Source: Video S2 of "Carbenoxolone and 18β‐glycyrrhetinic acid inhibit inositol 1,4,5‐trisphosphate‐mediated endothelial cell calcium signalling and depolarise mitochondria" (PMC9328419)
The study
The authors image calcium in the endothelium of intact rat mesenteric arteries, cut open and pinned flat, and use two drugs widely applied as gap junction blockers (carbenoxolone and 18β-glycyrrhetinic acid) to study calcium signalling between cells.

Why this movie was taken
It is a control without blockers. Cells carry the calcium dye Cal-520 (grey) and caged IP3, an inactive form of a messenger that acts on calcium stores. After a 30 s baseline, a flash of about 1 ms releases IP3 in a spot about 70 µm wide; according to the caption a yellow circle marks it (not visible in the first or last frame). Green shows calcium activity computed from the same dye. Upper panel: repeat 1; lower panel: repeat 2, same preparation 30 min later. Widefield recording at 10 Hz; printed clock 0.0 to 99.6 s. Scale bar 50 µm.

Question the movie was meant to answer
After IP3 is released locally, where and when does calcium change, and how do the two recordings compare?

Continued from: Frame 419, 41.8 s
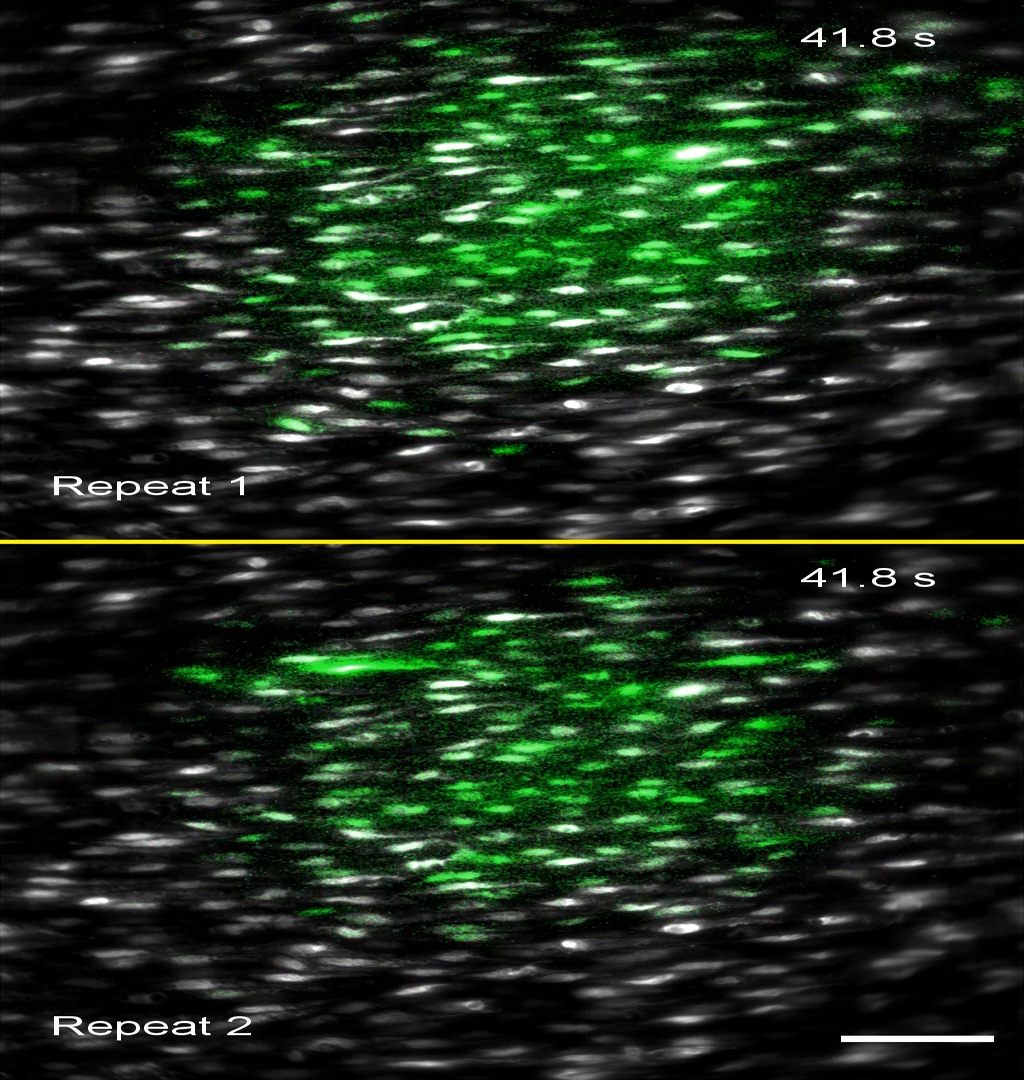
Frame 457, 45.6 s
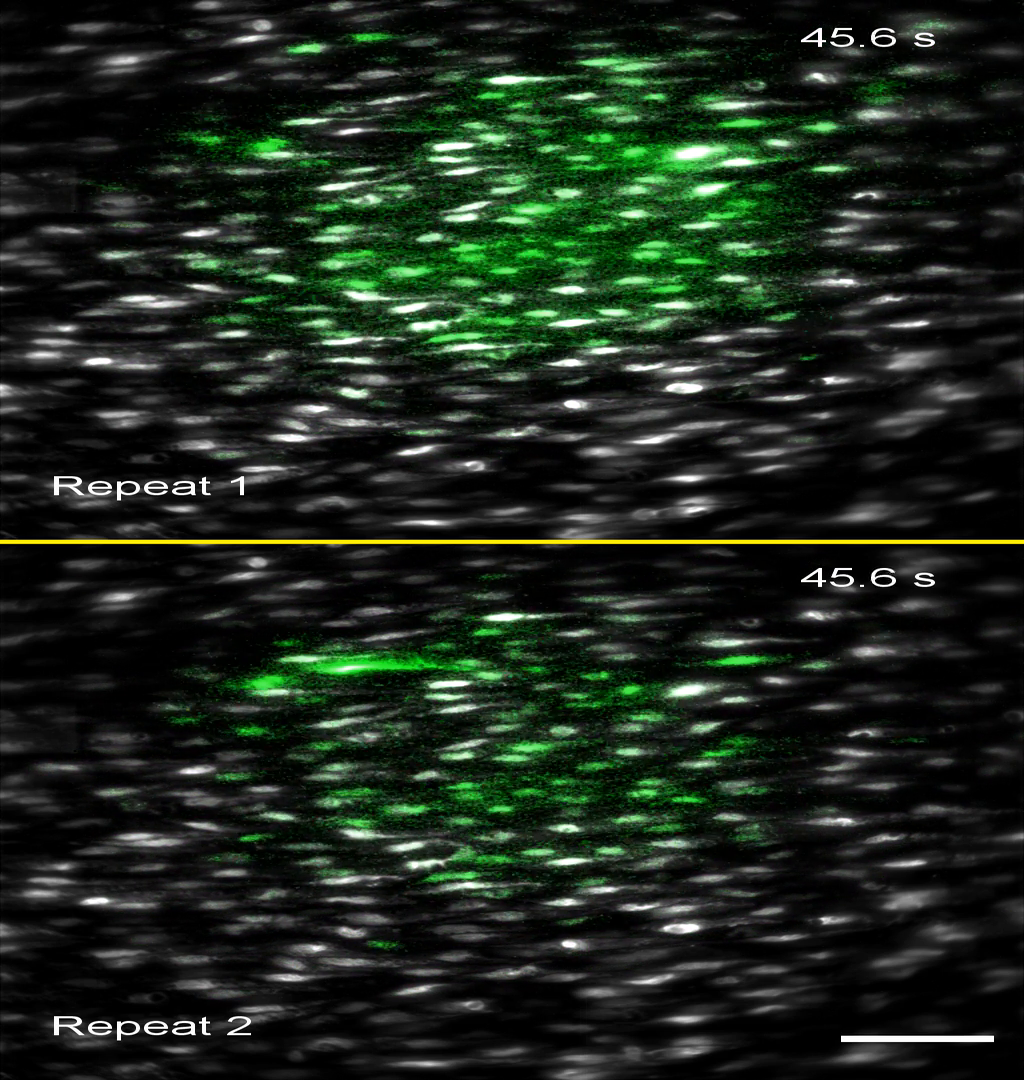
Fifteen seconds after release, recruitment of new cells has essentially stopped: the rim transients now come from cells that have fired before, while the central patch stays active but keeps weakening in both repeats. Repeat 1's outlying flank cluster has largely recovered without starting a continuing wave, and outliers beyond one end have also faded.

The clearest case is a separate flank cell that fired near 32.7 s in both repeats and fires again in both at 43.6 s, an almost identical interval of about 11 s. Across the rim, cells with short or long intervals in one repeat tend to keep them in the other. A cell-specific recovery time, set by store refilling, pump rate and IP3 receptor inactivation, would explain this better than arrival of an outside signal. Nor do the second firings come later with distance from the target, as an outward wave would require.

At the opposite end, in both repeats, an outer cell weakens as its inner neighbour brightens, the reverse of outward spread. The inner cell fires from about 44 s in repeat 2 and 45 s in repeat 1. A signal crossing back through the neighbours remains possible. Elsewhere a rim cell strong in repeat 1 at 41.8 s fires in repeat 2 by 42.4 s and fades within about two seconds.

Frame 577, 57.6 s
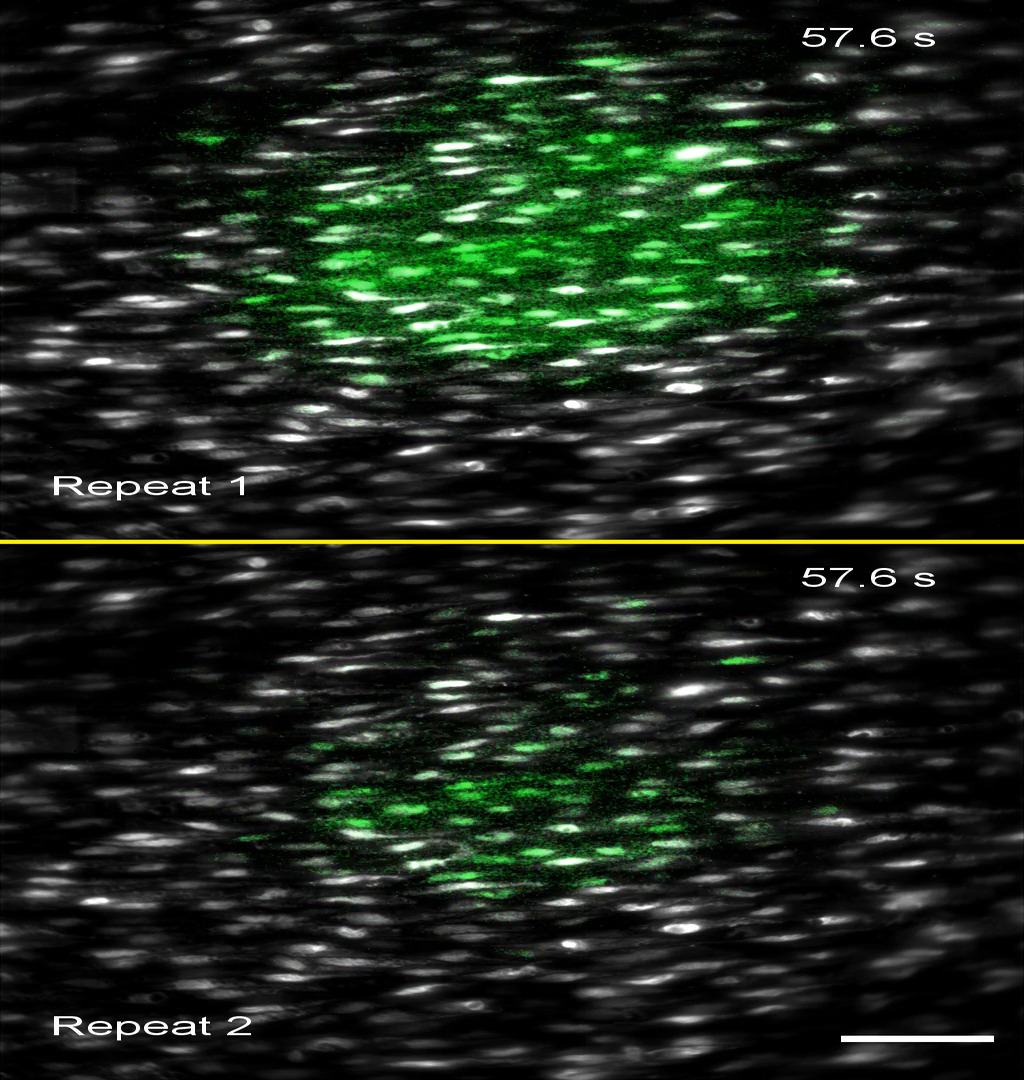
The endothelium is separating into a central patch with persistent calcium activity and a rim where cells fire repeatedly. The central decline ends in both recordings. Repeat 1's target signal bottoms out near 47 s and has climbed by about a third by 57.6 s; repeat 2 falls lower, to a minimum near 51 s, and is only starting to recover. The same dip and slow recovery appear in two other control preparations of this study, so this is a repeatable phase of the response. Photoreleased IP3 is usually cleared within seconds to tens of seconds, so renewed release or store-operated calcium entry may drive it. The rise is centred on the target, which argues against focus drift across the whole field.

Rim firing is clearly repetitive. One end cell fires near 45, 52 and, in repeat 1, 53 s, intervals of about 7 s in both repeats, and flank and opposite-end cells of repeat 1 return every 9 to 11 s. These are calcium oscillations, probably cycles of release, pumping and receptor recovery under residual IP3. A repeat 1 flank cell extends by 53.6 s and fades, with no visible spread. Repeat 2 cycles in fewer cells. Its roughly 55 µm streak, one long cell or several together, has stayed active since the flash, far longer than those transients, but is gone by 57.6 s.

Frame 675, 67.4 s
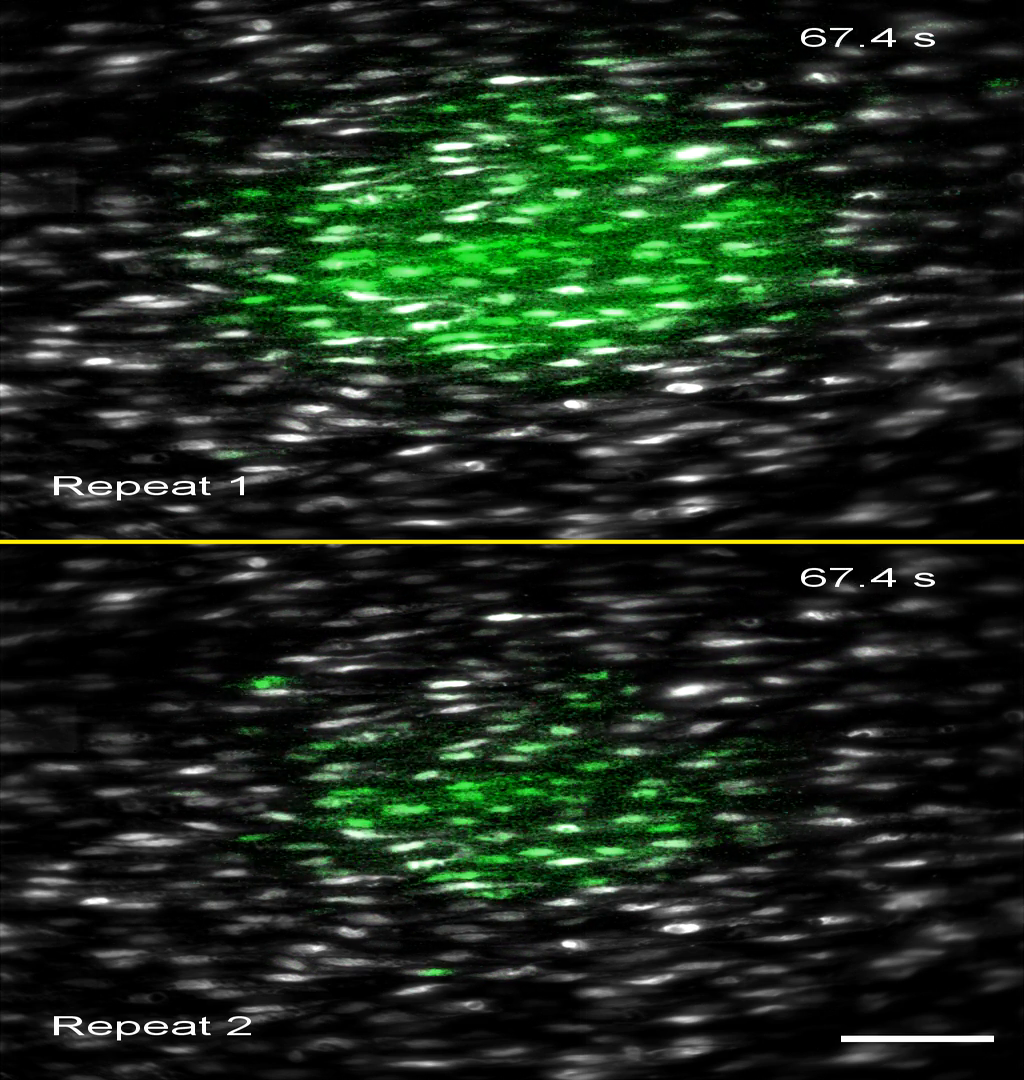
Nearly 40 s after release, calcium is rising again in the central cells of both recordings while individual rim cells keep cycling. Since 57.6 s repeat 1's target signal has risen steadily by about a third, and repeat 2's, from a much lower level, by about 60%. Store-operated entry or renewed release could drive it. Slow focus or background change is less likely, because distant tissue shows no such rise, although out-of-focus glow may add to the diffuse part.

At one end, the same two cells fire in turn in both recordings, but in different order. In repeat 2 the inner cell fires by 59.2 s, its neighbour about 20 µm outward follows, and the inner cell fires again by 67.4 s. In repeat 1 the outer cell leads. This suggests repeated refill and release in each cell rather than a fixed outward relay.

Along one flank, however, two matching cells about 33 µm apart fire in the same order. The first lights near 63.8 s in repeat 1 and 64.4 s in repeat 2, but the second follows after 0.4 s in repeat 1 and nearly 3 s in repeat 2. So variable a gap is hard to reconcile with a simple junctional route, and in repeat 1 the second cell already showed a faint rise near 62 s, so independent cycling is at least as likely.

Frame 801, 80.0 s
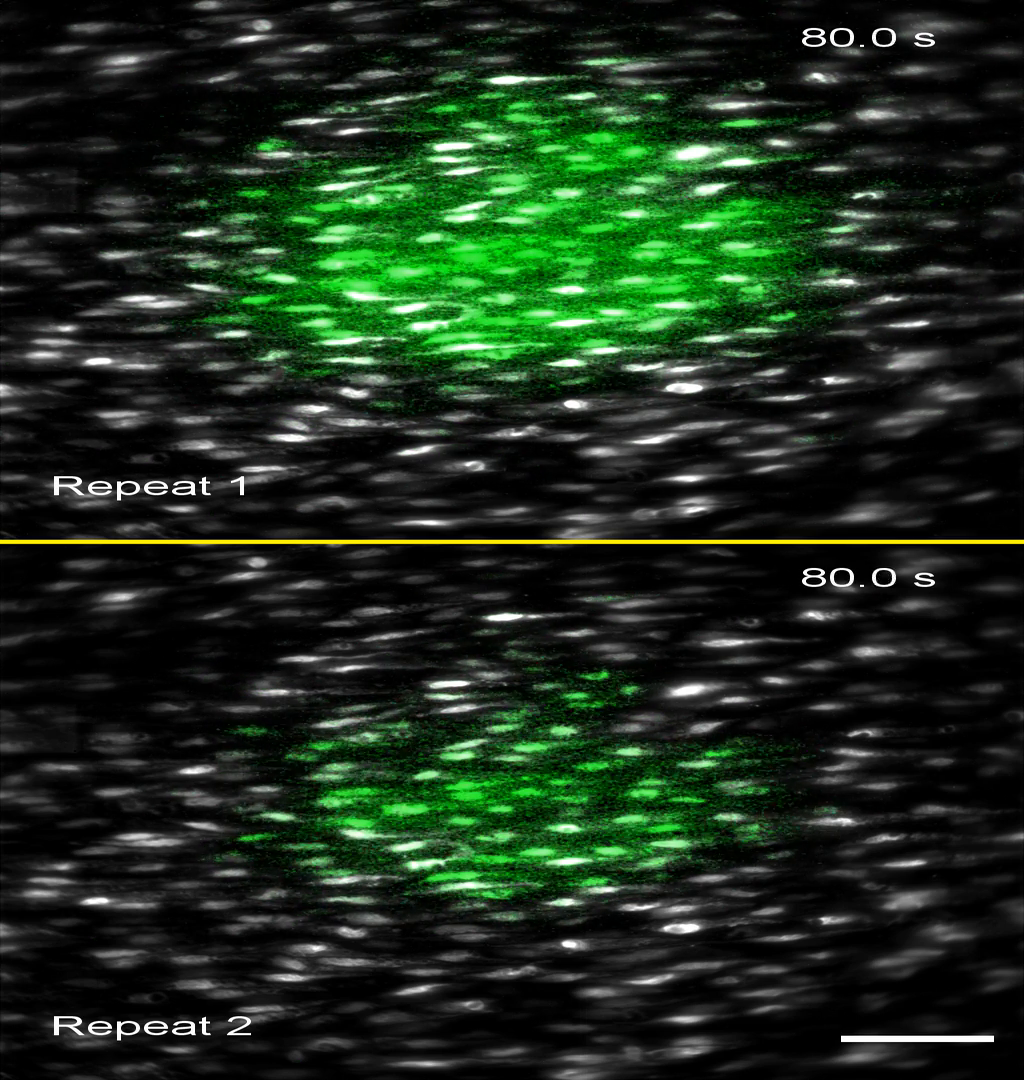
Fifty seconds after release, the endothelium combines a rising central calcium signal with repeated firing in rim cells. The centre strengthens in both recordings: since 67.4 s by about a fifth in repeat 1, which is beginning to level off, and by nearly half in repeat 2, whose active patch also spreads back over more of the cells in and around the target. Tissue far from the target shows no such rise, so this is a local process rather than drift of the whole field. Store-operated entry could contribute. The smooth, diffuse part may include out-of-focus glow, so calcium need not be rising in every cell. The slow regrowth looks unlike the fast outward recruitment after the flash.

The alternating end cells give firm evidence of repeated release. In repeat 2 the inner cell is active near 59, 67 and 76 s; in repeat 1 the inner, outer and inner cells are active at about 70, 74 and 80 s. The inner cell's interval has lengthened from about 7 s to 9 or 10 s in both recordings, as expected if residual IP3 is falling or stores refill more slowly.

A repeat 1 flank cell is strongly active at 73.6 s and mostly recovered by 75.8 s, recruiting no clear neighbour; it has fired several times since the flash. Other rim cells of repeat 1 cycle every 9 to 13 s.

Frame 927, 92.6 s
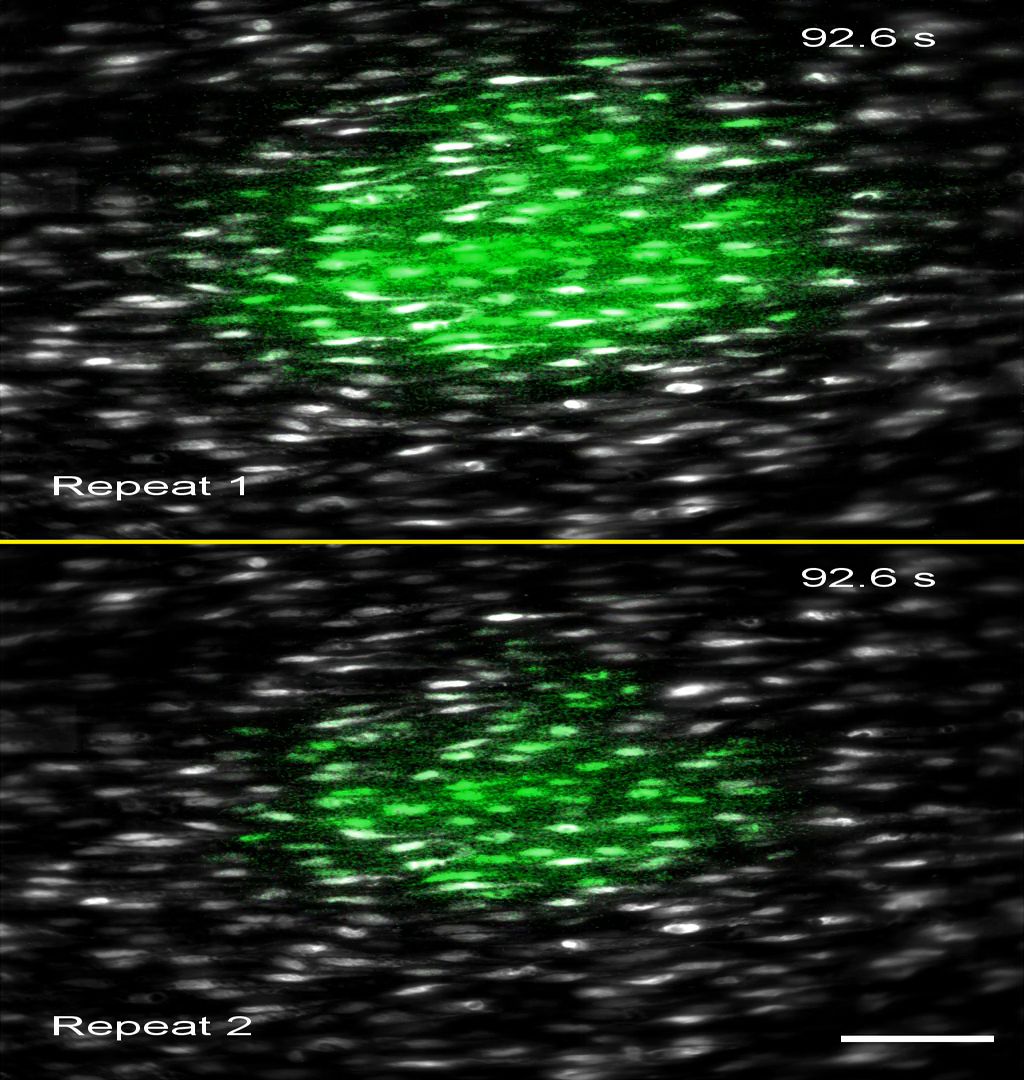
The central patch is approaching a plateau, sooner in repeat 1 than in repeat 2, while rim cells keep cycling. Since 80 s, repeat 1's target signal has gained only about 7% with no change in patch size, whereas repeat 2's has gained nearly a fifth and its patch is still enlarging slightly. Calcium entry balancing extrusion could hold such a state. A uniform background offset would not, because tissue far from the target stays unmarked.

The inner end cell strengthens the case for cycling. In repeat 2 it fires near 86 s, about 10 s after its last event, and in repeat 1 near 90 s, again about 10 s after its event at 80 s. Similar intervals in both recordings suggest a recovery time set by store refilling and IP3 receptor inactivation, although coupling between neighbours could also help pace it. A rim cell at the other end of repeat 1 returns near 86.5 s, again about 10 s after its last event, and one beside the patch in repeat 1 cycles faster, every 5 to 6 s, so each cell keeps its own rhythm.

In repeat 2, two separate cells are active at 82 s and quiet by 84 s. A distant repeat 1 cell fires near 88 s without visible recruitment. It has fired several times since responding to the flash, so this is a late cycle of a responsive cell rather than a relay reaching new tissue.

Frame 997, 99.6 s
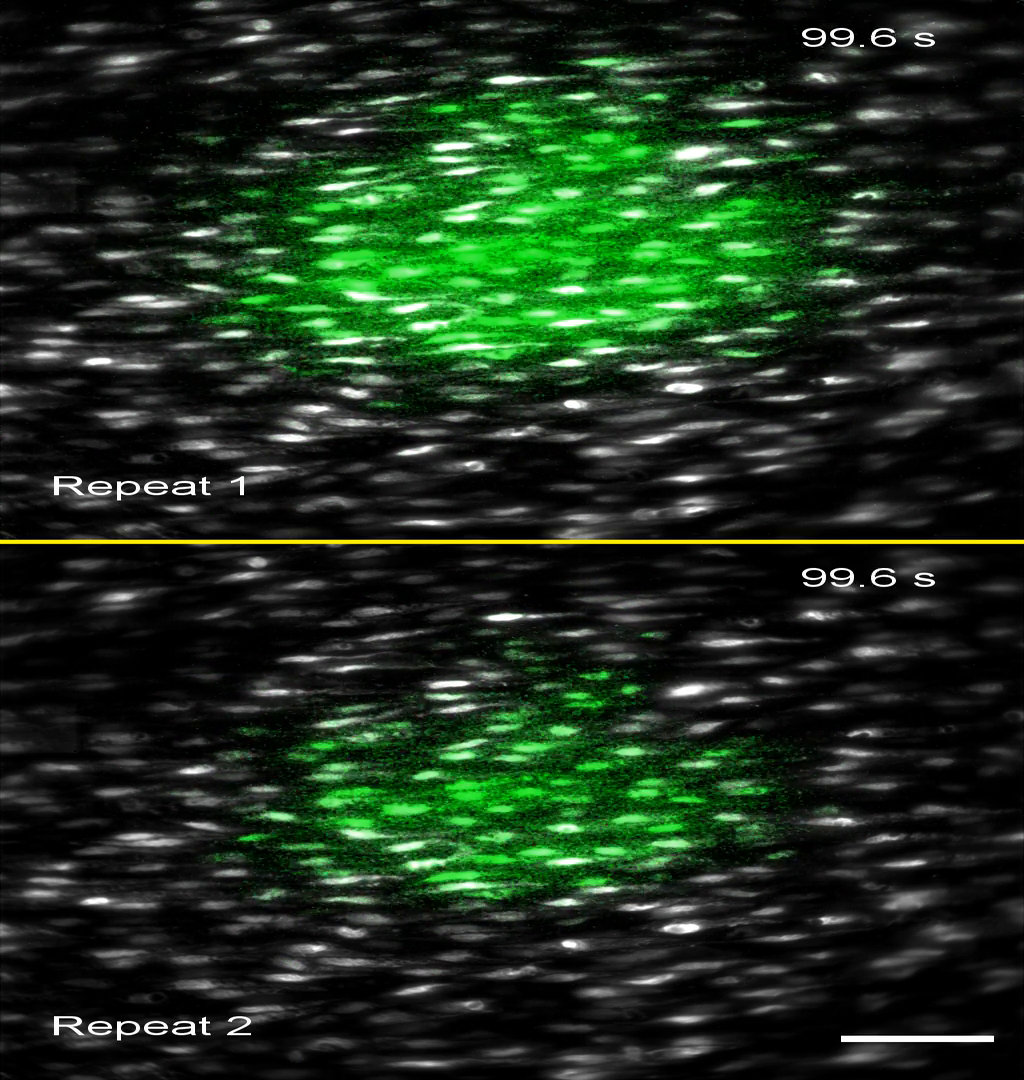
The endothelium ends the recording near a plateau: almost 70 s after release the central cells stay active in both repeats, repeat 2 at about two thirds of repeat 1's signal, and scattered cells outside them still cycle. The inner end cell of repeat 2 fires again near 96 s, 10 s after its last event. A flank cell separated from the patch is also active there at 96.0 s and gone by 98.4 s, recruiting no visible neighbour; it had fired twice before, early in the response. Pumps and IP3 receptor inactivation probably end such transients. Repeat 1 has a similar brief event beyond one end at 96.0 s, then weak activity in separate flank cells from 98.4 s. All are cells that have fired repeatedly, so these are late cycles rather than new recruitment.

Across the movie, local IP3 release evoked a fast, reproducible response well beyond the target, then staggered oscillations in the rim around a centre that dipped and rose again. Repeat 2 followed a similar pattern but later, over fewer cells and with fewer oscillations, so a blocker tested second would have to exceed that decline. This control cannot separate junctional spread, regenerative relay and stray-light release, nor show what sustains the central calcium.

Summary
IP3 opens receptors on the endoplasmic reticulum of endothelial cells. The released calcium promotes further release until pumps and receptor inactivation end it. In intact arteries, calcium then drives relaxation of the underlying muscle. Gap junctions may carry IP3, calcium or current to neighbours, but later work in this tissue argues that responding cells instead make their neighbours produce fresh IP3 (PMC12243451).

Both sheets were nearly quiet for 30 s, apart from one weakly active cell in repeat 1. Between 30.2 and 30.4 s, almost all targeted cells responded together, along with many outside. The active area then grew about 2.5-fold in 0.2 s, its edge advancing at roughly 130–160 µm/s, and slowed from 30.8 s. From about 31.2 s the continuous activity broke into separate cells. New cells were recruited, often singly, until about 42 s, but from about 35 s rim cells that had already responded began to fire again, and after 42 s essentially all rim transients were repeats, typically about 9–10 s apart. The central signal fell to a minimum near 47 s in repeat 1 and 51 s in repeat 2, then rose in both toward a plateau. Pumps probably restored calcium farther out, while entry or renewed release may have sustained the centre.

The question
The movie answers where, when and how similar clearly, but only partly shows how calcium activity spread. It began in and around the target by 30.4 s in both repeats, expanded rapidly by 30.8 s, reached its widest extent near 33 s, and contracted by about 50 s to a central patch that then strengthened until the end. Repeat 2 kept the same lopsided pattern and many matching cells. Timing was nearly identical in the target, but the lag grew outward, from about 0.2 s near the patch to over a second at the edge, and fewer cells responded or oscillated. Its final central signal was about two thirds of repeat 1's. Without blockers or a light-spread control, the movie cannot separate junctional transfer, regenerative relay and stray-light release. In two other control preparations of the study the first response barely exceeded the target before spreading, which favours real spread but does not exclude stray light here.

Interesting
1. The response reached farther beyond one flank than the other in both repeats. The two other control preparations came to lean the same way, so an instrument-related cause such as off-centre light or bath flow is at least as likely as local differences in coupling. Rotating the tissue under the same beam, reversing the flow and mapping the light with caged fluorescein would separate these.

2. Many rim cells oscillated, at 58 outer sites in repeat 1 and 40 in repeat 2, with intervals mostly 7–13 s. A cell's first interval was similar in both repeats, second firings were no later farther from the target, and one end cell slowed from about 7 to 10 s per cycle. Each cell's own store refilling and receptor recovery under falling IP3 could explain this; confidence is good for the repetition, moderate for the cause. Varied flash strength, partial store-pump inhibition and coupling block would test it.

3. Central activity dipped and then rose more than twofold in repeat 1 and nearly fourfold in repeat 2, and the other controls showed the same dip and rise. It stayed centred on the target, distant tissue did not rise, and recordings in which a blocker suppressed the response showed no late rise despite the flash, so whole-field drift or a pure light artefact is unlikely. Store-operated entry or continuing release is possible; the mechanism is untested. Removing external calcium, blocking Orai channels, and ratiometric or confocal imaging would test it.

